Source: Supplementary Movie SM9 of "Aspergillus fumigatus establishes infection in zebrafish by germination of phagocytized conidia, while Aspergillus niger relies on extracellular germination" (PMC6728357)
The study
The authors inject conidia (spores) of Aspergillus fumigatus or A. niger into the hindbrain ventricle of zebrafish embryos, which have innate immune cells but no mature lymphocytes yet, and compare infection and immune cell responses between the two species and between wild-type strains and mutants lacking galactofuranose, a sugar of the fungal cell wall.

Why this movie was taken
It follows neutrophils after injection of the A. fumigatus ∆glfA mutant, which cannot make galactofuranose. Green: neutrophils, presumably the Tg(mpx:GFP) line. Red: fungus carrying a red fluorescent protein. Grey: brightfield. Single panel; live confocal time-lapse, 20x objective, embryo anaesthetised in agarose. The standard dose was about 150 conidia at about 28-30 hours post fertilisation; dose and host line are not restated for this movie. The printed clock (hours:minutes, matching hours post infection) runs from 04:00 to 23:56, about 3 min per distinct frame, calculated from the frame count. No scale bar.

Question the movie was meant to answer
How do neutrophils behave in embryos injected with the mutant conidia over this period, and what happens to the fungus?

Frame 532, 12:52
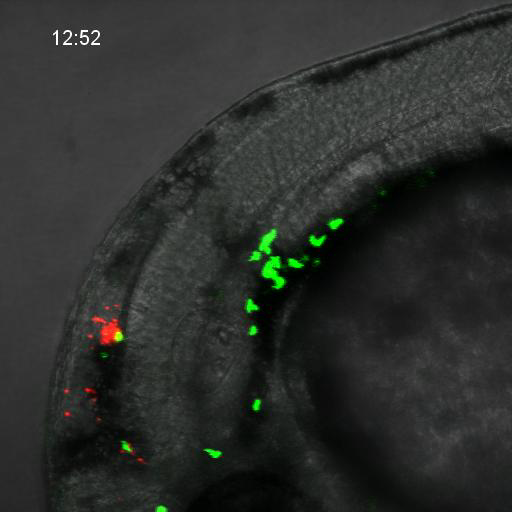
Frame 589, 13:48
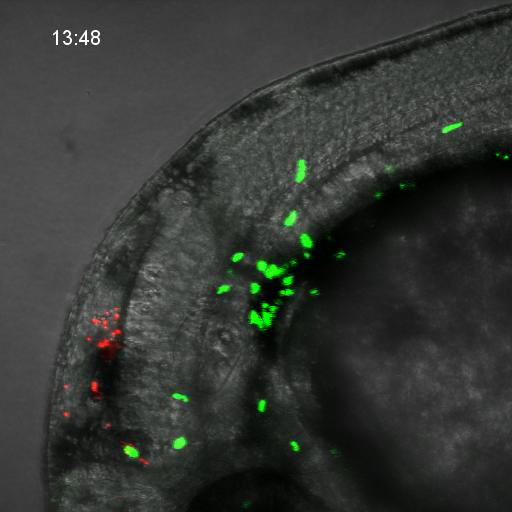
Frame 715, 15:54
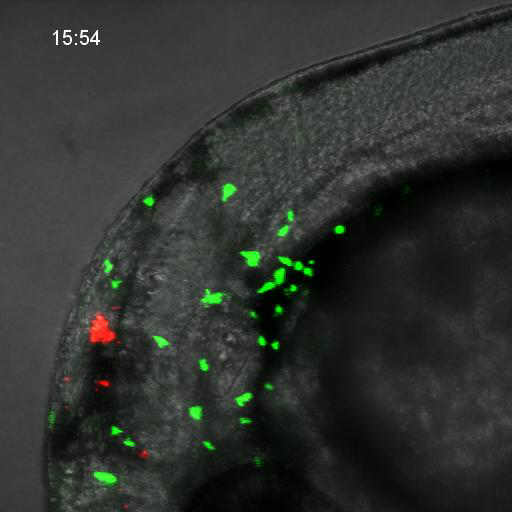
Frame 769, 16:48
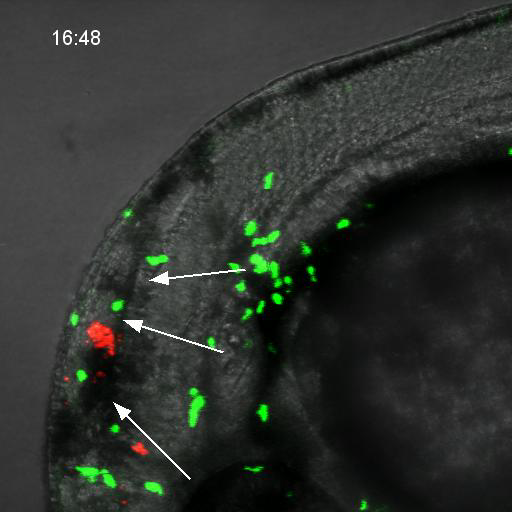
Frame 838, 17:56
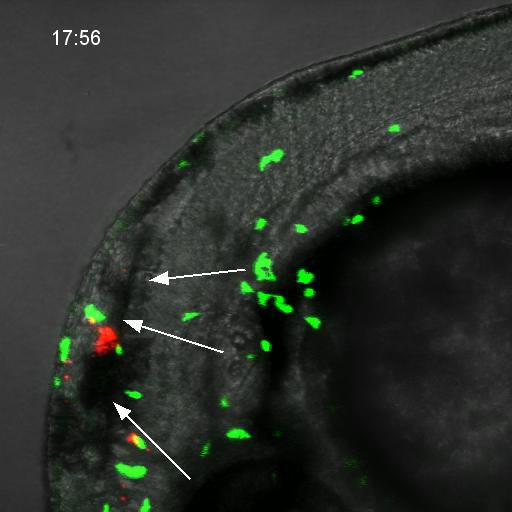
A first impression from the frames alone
Spores condense into one dense mass with no neutrophil in contact. Seen: separate grains at the rear of the cluster merge within about ten minutes around 14:42-14:50, and the last join by about 15:30. No neutrophil overlaps the cluster from 14:00 to 15:54. Known: macrophages take up resting A. fumigatus conidia in zebrafish and can cluster around them. Inference: unlabelled macrophages already holding spores draw together. Packing would then be a macrophage step that precedes the neutrophil phase.

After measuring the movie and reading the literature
Spore cluster repacks; source paper already notes clustering
In one fish, scattered fungal spores became one bright lump within about ten minutes with no neutrophil near them, but this was the last of at least three such packings, neutrophils had touched the cluster for most of the earlier hours, and the paper's own movie notes already describe the clustering and credit unlabelled macrophages.

What could not be tested comes first. Macrophages are unlabelled in this movie, no z-stack is available, and the only depleted comparison lacks neutrophils as well as macrophages. The cause is therefore inferred.

What is seen, in one embryo carrying the galactofuranose-lacking A. fumigatus mutant, is a sharp change near 14:42. Scattered grains disappear into a small lump within about ten minutes; grain number falls from 8 to 3. No neutrophil overlaps the cluster in 6 of 6 frames of the change, the nearest being 48 px away. Slight edge contact follows in 3 of 27 later frames, which I misplaced in my first version. Drift and brightfield resets do not explain it.

Three results go against the first reading. The footprint hardly shrinks while summed red nearly doubles, and red also rises at 3 of 3 packing events. So some material probably brightened or came into view, from another depth or from behind pigment. The event is a repeat: packings at about 07:55, 12:30 and 14:44 survive every smoothing used, with loosening between. And neutrophils overlapped the cluster in 239 of 271 frames before 13:02. Packing therefore precedes only the late neutrophil influx, and only in this embryo; in the wild-type neutrophil movie spore lumps join while neutrophils swarm beside them.

Clustering appears in 3 of 4 other movies, one embryo each. With the same mutant and labelled macrophages, 71-100% of spore signal in 12 of 12 sampled frames lies on or beside macrophages, and spots visibly join a macrophage-covered ball, although the packing measure itself does not rise until later. In the depleted embryo the largest object never exceeds 0.46 of spore area in 83 of 83 frames from 06:00 to 17:00; fusion waits until about 18:30 as fungal signal grows. Yet 2 of 15 earlier frames exceed 0.6, so the measure is not specific. I put macrophage clumping at about 60%, and a lump coming into view at about 30%.

The clustering is not new. The authors' note for this movie says mutant spores gradually form large bright clusters, presumably through unlabelled macrophages, with neutrophils later; their model figure draws it, and their counts show neutrophils significantly raised for this mutant only at 24 h. An earlier zebrafish study reports dense, size-changing macrophage clusters that limit germination and neutrophil recruitment. What remains is the speed and the repacking in one embryo, a small detail still open to a depth artefact.

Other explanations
1) An already packed lump comes into view from another depth or from behind pigment: about 30% as main cause. For: red rises at 3 of 3 packings; red swings through the whole movie; the lower lump dims against pigment at 13:36-14:00; red over dark pixels falls from 0.42 to 0.29 as the lump moves up. Against: grains vanish one by one into the lump, it stays packed for hours, and lower spots do not brighten in step. A z-stack test cannot be run.
2) Swelling or germination: about 5%. For: red rises; mean first germination of this mutant is about 14 h in depleted embryos (Fig. 6B). Against: ten minutes is too fast (inference); no hyphae seen in the frames viewed.
3) Neutrophils gather the spores: about 3% for this event. Against: 0 of 6 frames with overlap, nearest 48 px. Not excluded for the 07:55 and 12:30 packings, when neutrophils were in contact.
4) Drift, splice or brightfield reset: about 2%. Against: drift 0.1 px or less, resets at other times.

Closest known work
PMC6728357 (source, opened): same movie, same clustering, same presumed macrophage cause, neutrophils later; described as gradual. PMC6091969 (opened, passages) is the nearest other paper: in zebrafish, macrophages form dense clusters around A. fumigatus spores, inhibit germination and so later neutrophil recruitment; cluster size changes within individual larvae. Differs: measured over days, other strains, no minute-scale repacking in the passages read. PMC6746390 (opened, passages): neutrophils hand single conidia to macrophages early; macrophage-to-macrophage transfer cited as later. PMC6010348 (abstract only): macrophages shield another fungus's conidia from neutrophils. Left as new: only the abrupt pack-loosen-repack timing in 1 embryo.

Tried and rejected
Drift, splice, brightfield reset. Contraction of visible grains as the sole cause: footprint nearly unchanged, red up, and up in 3 of 3 packings. A first-time event: 3 robust packings. Packing always before neutrophil contact: 239 of 271 earlier frames show overlap, and SM4 disagrees. My own earlier claim that all small overlaps after 15:02 lie on the lower spot: wrong for 3 frames. Pigment or depth as full explanation: not settled. SM8 packing fraction as proof of joining: it did not rise over the visible join. Not opened: SM1, SM2, SM5-SM7, SM10-SM12, SM14, SM15.

